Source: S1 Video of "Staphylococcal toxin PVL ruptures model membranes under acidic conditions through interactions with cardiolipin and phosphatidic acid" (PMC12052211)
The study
The authors ask how Panton-Valentine leukocidin (PVL), a two-component pore-forming toxin, acts on human macrophages, using model membranes, a CRISPR screen, knockout cells and live imaging of organelles and cell death.

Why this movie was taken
It is the no-toxin control for movies of PVL-treated cells. Wild-type THP-1 human monocytes, differentiated into macrophages with PMA, are filmed without PVL. LysoTracker Red (red) marks acidic organelles such as lysosomes; loss of red means loss of acidification. Draq7 (blue, looks cyan here) is a DNA dye that cannot cross an intact plasma membrane, so it marks nuclei of cells whose membrane has ruptured (dead cells). The colours appear over a grey bright-field image. Single panel, widefield microscope, 10x objective, 37°C. One frame every 15 min; printed clock 00:00 to 04:00 (h:min). Scale bar unlabelled; probably 50 µm, as in the related still figure.

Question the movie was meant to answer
How do the LysoTracker Red and Draq7 signals behave over time in macrophages that receive no toxin?

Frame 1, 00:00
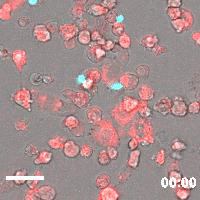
These THP-1 macrophages, made adherent and phagocytic by PMA, keep a large pool of acidic endosomes and lysosomes. In such compartments the V-ATPase spends ATP to pump protons inward, and LysoTracker, a weak base, becomes protonated and trapped there, so its signal reports a working pump and a membrane that holds the gradient. Draq7 tests a different barrier: it reaches DNA only once the plasma membrane has failed. With no PVL added, the movie asks whether culture, dye and repeated illumination alone disturb either one.

At the start the population is largely healthy. Most cells hold LysoTracker and exclude Draq7, so their lysosomes are acidic and their surface membranes intact; individual lysosomes are not resolved at this magnification. The cells differ, from broadly spread macrophages with a dim central area, probably the nucleus, to compact round ones, which may be less firmly attached or less differentiated. A few cells carry little LysoTracker yet exclude Draq7, so weak acidic staining does not by itself mean membrane rupture. Four Draq7-positive nuclei mark cells already dead, probably from differentiation or handling. They set the background against which any new deaths must be counted.

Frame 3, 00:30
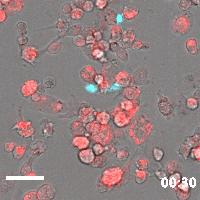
Without toxin, the macrophages keep both barriers working through the first half hour. LysoTracker stays strong in most cells, so the V-ATPase is still offsetting proton leak from the lysosomes, and no cell newly admits Draq7. The count falls from four to three because the dead nucleus at the field edge is no longer in view; a dead cell does not regain its membrane, so it probably drifted out. One remaining nucleus becomes elongated and patchy, perhaps from chromatin breakdown or tugging by neighbours.

The main change is in position. Compact cells shift by a cell diameter or more and gather around the large central macrophage, while the broad cell beside it, with a ring of LysoTracker around a dim centre, stays put, as expected of firm adhesion. Some of this movement is probably active crawling, which needs actin and ATP, but loosely attached cells may also drift, and 15-minute steps cannot separate the two. Thin processes now stand out between some cells, though sharper focus may contribute.

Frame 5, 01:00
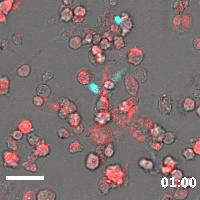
Without toxin, the macrophages lose neither barrier by one hour: LysoTracker is retained in most cells, and the same three nuclei remain Draq7-positive with no new ones. The elongated dead nucleus stretches and dims while the other two stay bright, so general bleaching is a poor explanation; its DNA is probably degrading, spreading or being pulled.

The gathering noted earlier was transient. Compact cells leave the large central macrophage and form small groups elsewhere, while it and its ring-like neighbour hold position. A strongly acidic cell, probably one that was round at 00:30, extends a point along its apparent path at 00:45, then rounds up. Such extension and rounding favours actin-driven crawling over drift for this cell. Long processes at the upper left also vanish by 01:00, probably retracted, though a focus shift could hide thin ones.

One isolated rounded cell becomes two-lobed, then two adjoining bodies. It may be dividing, although PMA usually stops THP-1 proliferation; two overlapping cells separating would look similar.

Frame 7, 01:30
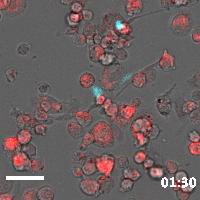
Without toxin, most macrophages still hold both barriers at 01:30. LysoTracker remains visible in most cells, although its sum over the field is about a third below the start, and no fourth nucleus takes up Draq7. The two denser dead nuclei both give about a quarter less Draq7 than at 01:00. A dip shared by separate nuclei fits focus better than chromatin loss in one of them. The elongated nucleus has faded steadily, which focus alone does not explain.

The living cells keep remodelling. One acidic cell, probably round at 01:15, now tapers to points, with a thin process tens of micrometres long running back past the elongated nucleus. That nucleus touched a cell at its tip at 00:45, probably this one, and its long axis points along the cell's departure, so the cell may have drawn the sticky chromatin out. The process could be a retraction fibre or an exploratory extension. Compact cells now overlap the ring-like macrophage, whose dim centre holds pale rounded bodies; engulfment and cells lying on top cannot be separated here.

The suspected division now looks unlikely: the paired bodies form one round outline by 01:15 and remain so, fitting overlap or a transient constriction.

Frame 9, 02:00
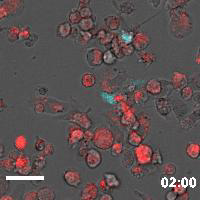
Most macrophages keep acidic lysosomes and a sealed surface at two hours: LysoTracker persists, and no fourth nucleus admits Draq7. The field-wide LysoTracker sum rises by about a quarter at 01:45, then falls back to about a third below the start. A swing this reversible probably includes focus or cell movement. The central macrophage's own signal is no weaker than at the start, which argues against a general failure of proton pumping.

The elongated dead nucleus is now barely visible. The uppermost turns ragged as it is carried nearly half a scale-bar length with its neighbours. The third trails a compact acidic cell away from its former round neighbour, stretching as it goes, which suggests live cells are pulling on sticky, exposed chromatin. Because old dead nuclei can fade, Draq7 counts at one time can miss earlier deaths.

The large, strongly acidic cell probably crawls about one scale-bar length in 30 minutes, while the central macrophage stays anchored and rounder. The tapered cell has rounded by 01:45 as its long process disappears, fitting retraction better than extension toward a target.

The pale bodies over the ring-like macrophage separate into compact cells by 01:45, so overlap looks likelier than engulfment. LysoTracker still lies at the ring's site, so the spread macrophage probably remains beneath them.

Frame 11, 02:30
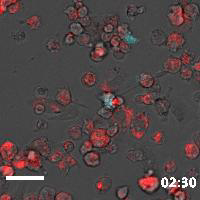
Without toxin, no new nucleus admits Draq7 by two and a half hours, and LysoTracker still marks most cells, though its field-wide sum is about 40% below the start. What changes most is the dead chromatin. The nucleus touching a compact acidic cell loses about two thirds of its Draq7 signal in these 30 minutes and turns pale and granular. Its DNA is probably being degraded or spread too thinly to see; clearance by living cells could contribute, but overlap looks much the same at this magnification. The uppermost nucleus keeps its total signal, so general bleaching of Draq7 is a poor explanation. The elongated nucleus is faint at 02:15, then only a trace barely above background, leaving two clearly stained nuclei.

Motility continues. The large acidic cell elongates by 02:15, then moves farther and widens, with a small pale body behind it that could be a tail remnant or debris. Another cell, probably the one angular at 02:00, rounds and then moves on with a thin process pointing back along its path, which favours a retraction fibre.

Beside the anchored central macrophage, LysoTracker again rings a dim centre as overlying compact cells leave.

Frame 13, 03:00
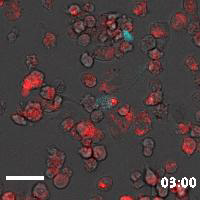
The macrophages remain sealed at three hours, with no third nucleus clearly admitting Draq7. LysoTracker persists in most cells, at about two thirds of its starting sum, so the slow decline has not become a collapse. The granular dead nucleus is partly hidden at 02:45 by a pale compact cell, then shows again as that cell lies to one side. Its total Draq7 signal hardly changes and stays near a third of its 02:00 value. Passing overlap therefore explains the brief disappearance, but the chromatin lost earlier has not come back into view. A faint trace remains near the elongated nucleus's former site, so its DNA probably spread out rather than vanished completely. The uppermost nucleus looks denser again, perhaps folded by its neighbours or in better focus.

Strongly acidic cells on the left shift by more than a scale-bar length, apparently together. Such speed and shared direction suggest loosely attached cells drifting, with crawling possibly added. The ring-like macrophage stays put, but the central one broadens and moves aside, so its anchorage is only relative, unless overlapping cells distort its outline.

One pale oval cell becomes two-lobed; division, transient constriction and overlap all remain possible.

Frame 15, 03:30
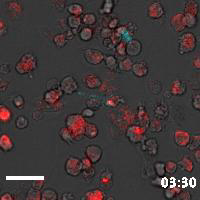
The macrophages remain sealed at three and a half hours, with no new Draq7-positive nucleus, but LysoTracker drops by more than a third across the field between 03:15 and 03:30. The central macrophage and a round cell that stays in place both dim by about a quarter. A step shared by separate cells could come from focus or illumination, but a loss of lysosomal acidity cannot be excluded. Most cells still show some signal. The large, strongly acidic cell on the left moves toward the field edge by 03:15, where bright round cells lie at 03:30, so its relocation or exit is likelier than lost acidification.

The granular dead nucleus is now drawn into a faint strand about one scale-bar length long. One end stays beside a compact acidic cell; the other lies near a grey granular cell, probably the one touching it at 03:00, which has moved away. This supports tethering of sticky chromatin between cells, though fluid drag could contribute. A pale cell overlies part of it at 03:15. The uppermost nucleus frays again.

The ring-like macrophage loses its clear outline under overlapping cells, so contraction and masking cannot be separated. The two-lobed cell cannot be traced to two daughters, leaving division unsupported.

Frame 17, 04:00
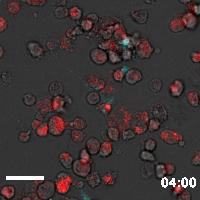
Four hours without toxin bring no wave of Draq7 uptake, but LysoTracker is weaker. Its sum over the field stays about 55% below the start from 03:30 onward, and more cells look pale, although most still show some signal. The central macrophage is no dimmer than at 00:00, so the decline is uneven: dye loss, bleaching, focus, cell turnover or partial loss of acidity could contribute, and only the last is a change in the lysosomes.

A stained patch appears between two LysoTracker-positive cells below the uppermost dead nucleus at 03:45, then turns brighter and more compact by 04:00. It has no cell outline of its own. It could be chromatin from an old dead nucleus or a small new death. The uppermost nucleus had lost no measurable signal when the patch appeared; its fall by 04:00, where bright cells crowd over it, comes later. A faint smear at the lower edge probably drifted in. The long strand breaks into faint patches, one still beside its compact acidic cell.

A strongly acidic cell, probably from the left edge, trails a tapered rear at 03:45, then rounds beside the central macrophage, supporting relocation over lost acidification. That macrophage moves about half a scale-bar length toward it, with a narrow link to a compact cell behind. The ring-like macrophage partly reappears, favouring masking over contraction.

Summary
These macrophages spend ATP to maintain two barriers. The V-ATPase keeps lysosomes acidic, which traps LysoTracker, and an intact plasma membrane keeps Draq7 from DNA. Without PVL the surface barrier holds in nearly every cell from 00:00 to 04:00, while LysoTracker persists in most cells but weakens. Four nuclei are already Draq7-positive at 00:00. Three remain in view at 00:30, after one probably drifts out, and two are clear at 02:30, when the elongated one is only a trace. A second loses about two thirds of its stain from 02:00 to 02:30 and forms a strand by 03:30, probably because living neighbours pull on sticky chromatin. A small compact patch of uncertain origin appears at 03:45.

The population rearranges throughout. Compact cells gather and separate, and some extend points and then round up (00:30–02:30), which suggests actin-driven crawling. The larger shared shift near 03:00 looks more like drift. The ring-like macrophage stays in place, whereas the central one holds until about 02:45 and then moves about one scale-bar length by 04:00, so adhesion differs between cells and over time. Suspected divisions at 01:00 and 03:00 were never confirmed.

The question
Without toxin, Draq7 uptake stays rare: four nuclei at 00:00, three at 01:00, two clear ones at 03:00, and at 04:00 one old nucleus, a new patch and faint remnants. One late death behind the patch cannot be excluded. LysoTracker is not steady. Summed over the field, it is about a quarter lower at 01:00, a third lower at 02:00 and 55% lower at 04:00, with reversible swings between frames and a step down between 03:15 and 03:30. The central macrophage does not dim overall, and strongly acidic cells are present at 00:00, 02:00 and 04:00.

So the movie answers clearly for membrane rupture, but only partly for acidification. LysoTracker Red bleaches under strong laser light [PMC7254985], and focus or cell turnover could also lower the signal, so the decline need not mean alkaline lysosomes. In the companion movie of wild-type cells given PVL, the same measure falls about 67% by 00:30 and 80% by 01:00, and many nuclei take up Draq7. The early difference is therefore large, while late LysoTracker loss should be read against this declining control.

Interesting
1. Dead nuclei disperse. The elongated one lies along the path of a departing acidic cell (00:45–01:30), and another becomes a strand (03:30). Exposed chromatin may tether cells, and its loss would make Draq7 counts underestimate past deaths. I am confident of the dispersal, less so of pulling. Adding DNase, or blocking actin with cytochalasin D, while imaging at one-minute intervals would test this.

2. LysoTracker falls unevenly among sealed cells; pale and strongly acidic cells sit side by side at 04:00. Uneven lysosome content or pH could explain this, and so could dye export, since P-glycoprotein transports LysoTracker [PMC5867146]; whether these cells use it is unknown. The variation is clear, its cause is not. Ratiometric lysosomal pH and LAMP1 in the same cells, with fewer exposures and a P-glycoprotein inhibitor, would separate these.

3. A cluster of living cells persists around the uppermost dead nucleus. It could reflect attraction or sticky DNA, but cells were already there at 00:00, so my confidence is low. Placing dead cells or DNA-coated beads in sparse cultures and tracking approach, with DNase controls, would test it.

